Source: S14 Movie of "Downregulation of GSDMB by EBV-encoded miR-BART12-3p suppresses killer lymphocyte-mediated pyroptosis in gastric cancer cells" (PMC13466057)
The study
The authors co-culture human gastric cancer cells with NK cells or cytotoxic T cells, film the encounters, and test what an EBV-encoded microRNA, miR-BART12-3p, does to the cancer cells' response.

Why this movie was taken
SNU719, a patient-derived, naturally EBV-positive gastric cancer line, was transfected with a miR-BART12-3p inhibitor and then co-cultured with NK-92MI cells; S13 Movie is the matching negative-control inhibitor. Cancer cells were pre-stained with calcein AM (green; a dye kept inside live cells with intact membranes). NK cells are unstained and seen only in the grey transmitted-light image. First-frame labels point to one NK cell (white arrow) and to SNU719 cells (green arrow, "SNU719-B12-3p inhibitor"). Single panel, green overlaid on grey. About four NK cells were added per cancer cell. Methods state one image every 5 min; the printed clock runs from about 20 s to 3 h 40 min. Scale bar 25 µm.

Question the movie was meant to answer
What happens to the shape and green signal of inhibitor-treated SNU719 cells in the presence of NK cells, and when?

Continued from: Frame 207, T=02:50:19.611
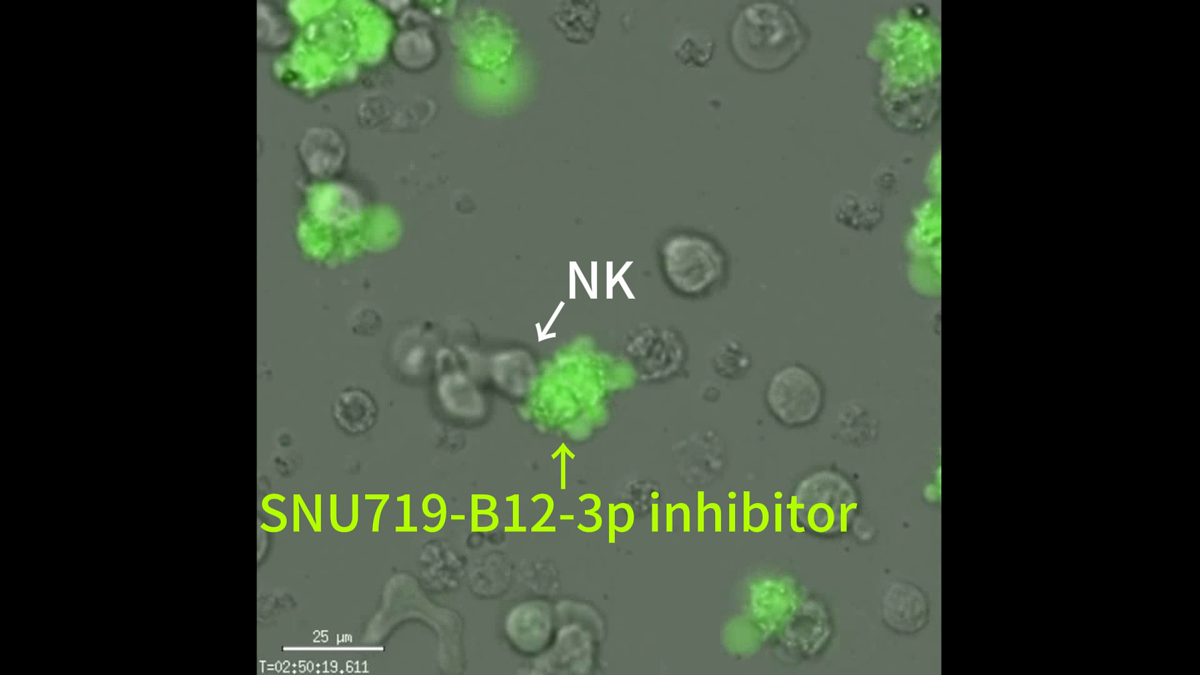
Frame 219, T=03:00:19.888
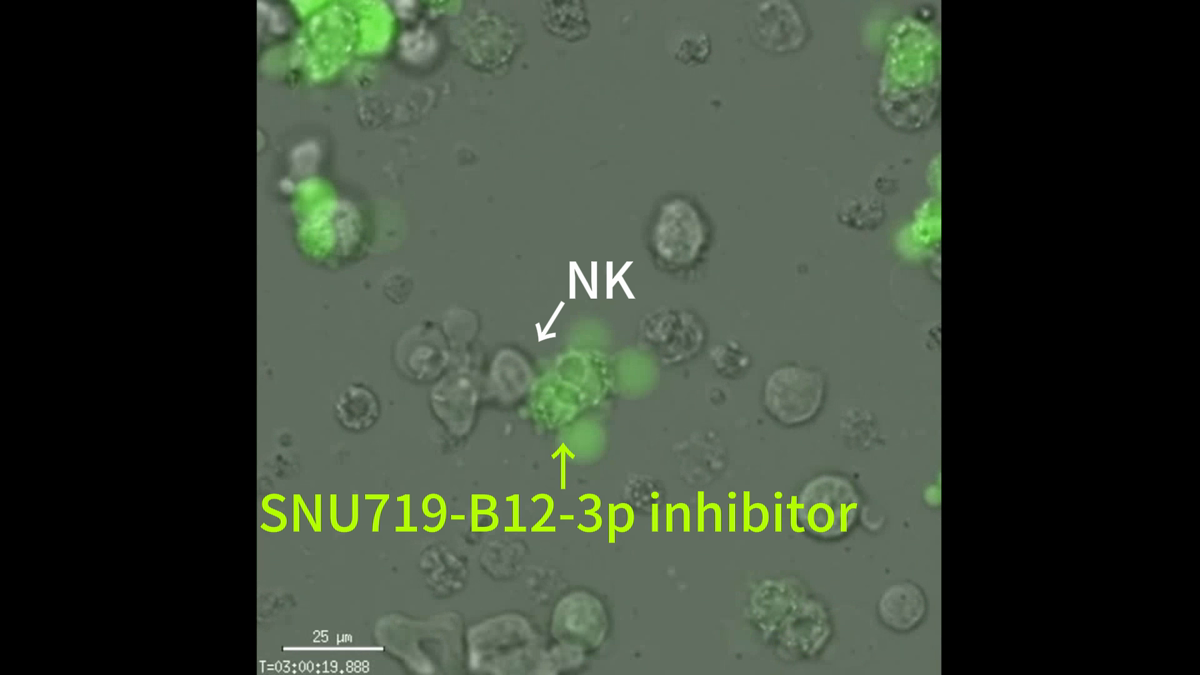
The SNU719 cells are failing in quick succession, and the target held by the labelled NK cell is now among them. In the central doublet, smooth lobes enlarge by 2 h 55 min while the bodies stay bright. By 3 h three pale balloons of about 10 µm stand out and both bodies have dimmed abruptly, exposing rounded internal outlines, perhaps nuclei. Swelling dilutes calcein, but the abrupt loss from the bodies points to leakage, though some dye remains. Both partners dim within the same 5 minutes, so neighbours do not always fail separately.

The upper-left ballooned cell, the lower-right survivor and the lowest cell at the right edge lose most of their signal by 2 h 55 min, and the cap of the upper-right survivor starts to empty by 3 h. At the far left, one partner's balloon fades and a grainy, dye-poor body remains beside its bright sister, although the attached NK cell's overlap blurs identities.

Pyroptosis-like pore formation remains the best fit. The central lysis comes about 2.5 h after first contact. In cytotoxic T cells attacking solid-tumour-type targets, death can lag binding by 1.8 ± 1.5 h (PMC8410835), so a delayed NK effect is plausible, but the near-synchrony with cells lacking visible contact also allows soluble factors or shared stress.

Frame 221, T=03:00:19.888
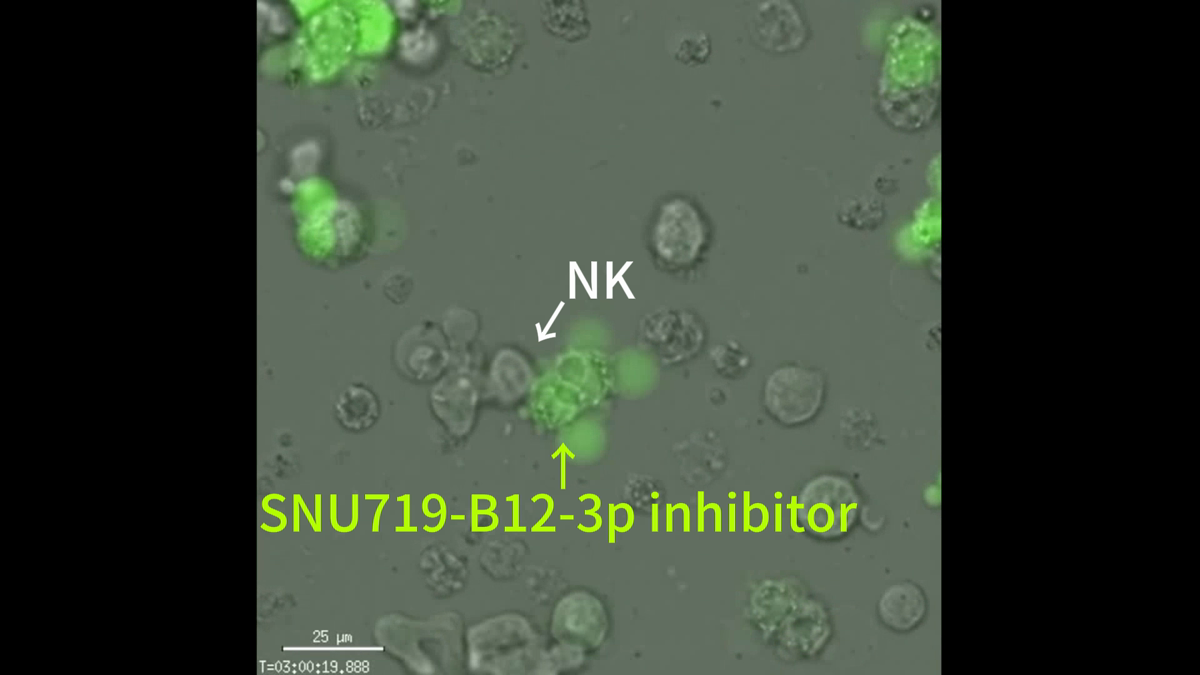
No biological time passes here: the clock still reads 3 h 00 min and the cells are unchanged, so the movie is holding on a single moment. The unchanged balloons and remaining calcein in the central SNU719 doublet therefore say nothing about whether its membranes have stabilised or leakage has slowed.

The held moment does show the doublet caught partway through failure. Its three smooth balloons still contain dye, while its two knobbly bodies are dim but not yet empty, unlike the nearly dye-free remains of the lower-right doublet. The labelled NK cell, still beside it, stays intact and free of obvious calcein, so there is no sign that it is lysing or taking up much dye from its target. Whether the doublet becomes a similar ghost depends on the next true time point.

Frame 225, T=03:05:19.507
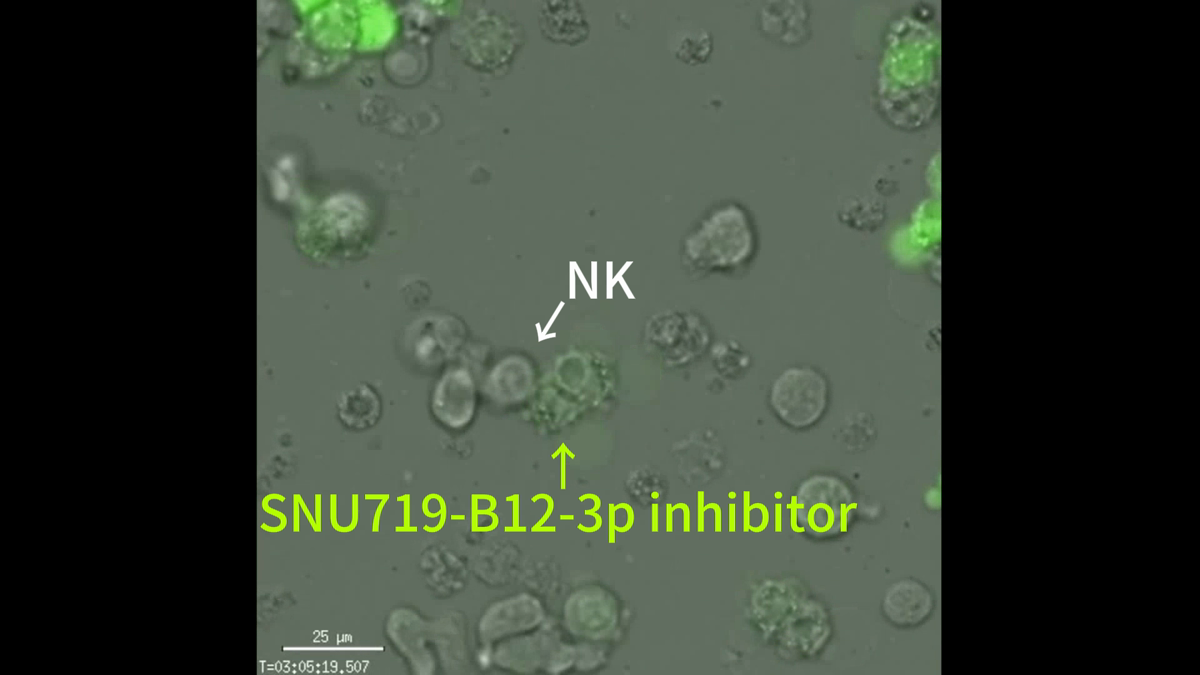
The central SNU719 doublet completes its lysis, so the partial leakage at 3 h was a stage on the way to a ghost, not a recovery. Bodies and balloons empty together within 5 minutes, as expected if they share one leaking cytoplasm. Faint balloon discs of similar size remain, so the blebs need not burst: their membranes can become permeable and still hold their shape. The bodies keep their footprint, rounded internal outlines (probably nuclei) and a little bound or trapped dye, which fits lysis better than apoptotic fragmentation.

The far-left bright partner also drops to a grainy remnant, its balloon gone, beneath the attached presumed NK cell, and the lowest cell of the upper-left cluster empties too. In the upper-right survivor, the cap finishes emptying and calcein is left in a rounded core about 11 µm across. That core could be the nuclear region of a leaking cell, or a separate, still-sealed cell beside an emptied one. A few cells at the upper left and right edge still hold dye.

The labelled NK cell stays round and intact, and another unstained cell crawls about 10 µm, so this lysis largely spares the presumed killers. That fits either pyroptosis-like or perforin-driven death.

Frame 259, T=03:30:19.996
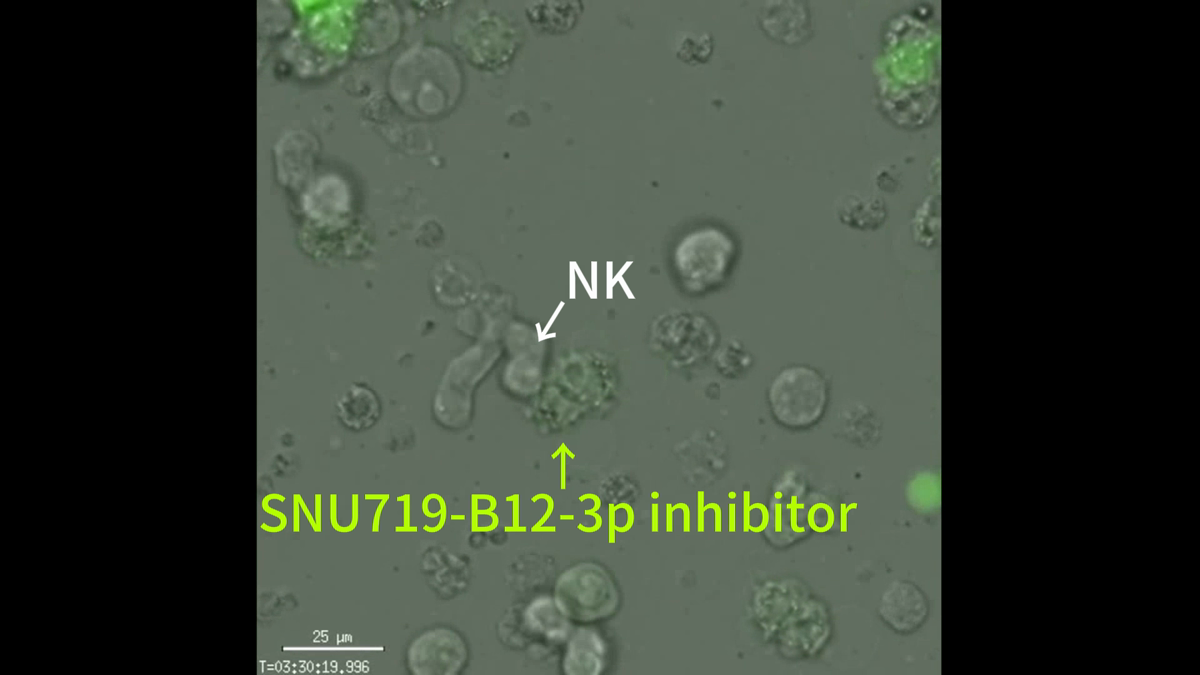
The remaining SNU719 cells keep dying one by one, and one at the right edge shows how abrupt membrane failure is. Its balloon enlarges to about 12 µm and stays bright until 3 h 25 min; by 3 h 30 min body and balloon have both lost nearly all calcein, leaving a grainy ghost. So ballooning can precede gross leakage, as expected if ion and water entry swells the cell before large dye loss. One upper-left partner empties by 3 h 10 min, and a balloon from a largely unseen cell at the lower right edge is growing. The upper-right core fades only slowly and pushes out a small calcein-filled bulge from about 3 h 20 min, so it is probably a still-sealed cell beginning to balloon rather than dye held in a nucleus.

The labelled NK cell elongates from 3 h 15 min but stays against the central ghost, so lysis has not triggered prompt detachment; cytotoxic T cells can likewise stay engaged with a dead target (PMC8410835). The far-left attached cell shifts off its remnant without obvious calcein, supporting overlap rather than dye transfer.

Some unstained cells change too: one near the upper left swells around a vacuole or inclusion, and another becomes lobed after 3 h 20 min. Presumed killers may therefore not all be spared.

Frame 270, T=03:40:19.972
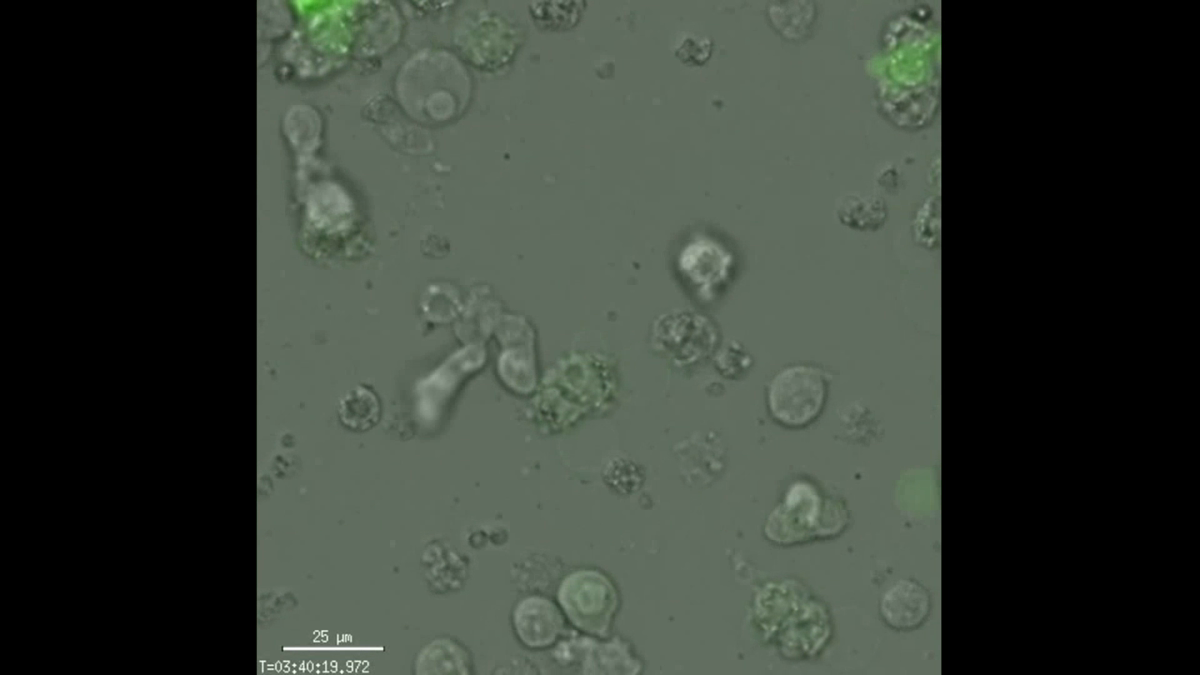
The last clear lysis of this interval repeats the established sequence, swelling first and then leaking. At the lower-right edge, the balloon of a largely unseen SNU719 cell stays bright at 3 h 35 min. By 3 h 40 min it is a larger, faint disc, whose paling exceeds what this modest swelling would explain by dilution alone. Its surviving outline supports a balloon membrane that becomes permeable without bursting, as pyroptosis-like pores could cause. The central ghost regains no calcein, so its lysis looks terminal. The upper-right core still holds dye and its calcein-filled bulge has grown, so another SNU719 cell may be ballooning before it leaks; upper-left cells also hold dye, though one is slowly dimming.

The labelled NK cell stays elongated and pinched, now touching the ghost mainly by its lower end, perhaps beginning to disengage. Other unstained cells remain active: one above the far-left remnant stretches out on a narrow stalk, and the cell right of centre extends a taper by 3 h 35 min, then narrows into a grainier body, either retracting or in distress.

Ballooning death therefore dominates after about 2 h 15 min, but its dependence on NK cells or the inhibitor still needs the controls.

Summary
NK cells kill by adhering to a target and delivering lytic granules. Calcein reports when the target's plasma membrane fails. Inhibitor-treated SNU719 cells began mostly smooth and bright, and became knobbly within 5–10 min while staying sealed, even without visible NK contact. The labelled NK cell crawled to the central doublet and engaged it at about 30–35 min. It loosened around 95 min and was pressed against the doublet again by 120 min, with no visible lysis. Blebs coarsened from about 2 h. From 2 h 15 min, SNU719 cells swelled smooth, calcein-filled balloons and then lost dye: upper right by 2 h 25–2 h 30 min, lower right by 2 h 45 min, and the central doublet between 3 h and 3 h 05 min. Others followed until 3 h 40 min, leaving grainy ghosts, although some upper-left and upper-right cells kept dye. The labelled NK cell survived its target's lysis. Membrane pores admitting ions and water would explain this sequence, and gasdermin pyroptosis, which granzymes can trigger (PMC12547243), fits well, but no pore protein was imaged.

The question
Inhibitor-treated SNU719 cells change in two steps. They become knobbly by 5–10 min with calcein retained, then balloon and leak from about 2 h 15 min, mostly by 3 h 05 min. Compare 20 s, 35 min and 2 h (sealed) with 3 h (balloons, dimming bodies) and 3 h 40 min (mostly ghosts). The movie answers clearly what happens and when, within 5-min sampling. The matching negative-control inhibitor movie (S13) looks different: many NK cells cluster on the SNU719 cells, which roughen and fade gradually, but no smooth large balloons were seen in the time points examined and some calcein remains to 4 h 10 min. That supports an effect of the inhibitor on how these cells die, but it is one field per condition, and display settings and NK crowding differ. The NK cells' role is only partly shown, because some cells lysed without visible contact and no NK-free control was examined. Swelling before leakage suggests lytic death, but does not separate pyroptosis from perforin damage or secondary necrosis.

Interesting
1. Knobs spread across SNU719 surfaces within 10 min, before visible NK contact. In S13 most cells were still fairly smooth at about 45 min and rough by about 80 min, so roughening is not unique to the inhibitor but came earlier here. This could be cortical blebbing from handling or imaging stress, or a response to soluble factors. I am confident of the change, not its cause. Test: film both conditions side by side without NK cells, with NK-conditioned medium, with less light, and with a myosin inhibitor.

2. Cells with and without visible contact lysed within the same 90 min, after a long latency. Shared soluble signals, earlier unseen hits or common stress could explain it; in T cells, repeated sublethal hits add up before a target dies (PMC8410835). Moderately confident; contacts may be hidden by focus or the frame edge. Test: transwell cultures, perforin or granzyme blockade, and gasdermin cleavage or knockout with live caspase reporters.

3. Unstained cells may take up material too. Near the upper right, a cell breaks up against a round neighbour at 95 min and one larger vacuole-filled cell remains by 105 min. Near the upper left, a round cell swells from about 3 h 05 min to about 18 µm around a round inclusion. Engulfment, one NK cell inside another, or vacuoles in a dying cell could explain these. Low confidence. Test: label NK and cancer cells separately, add a membrane dye, and take confocal stacks.

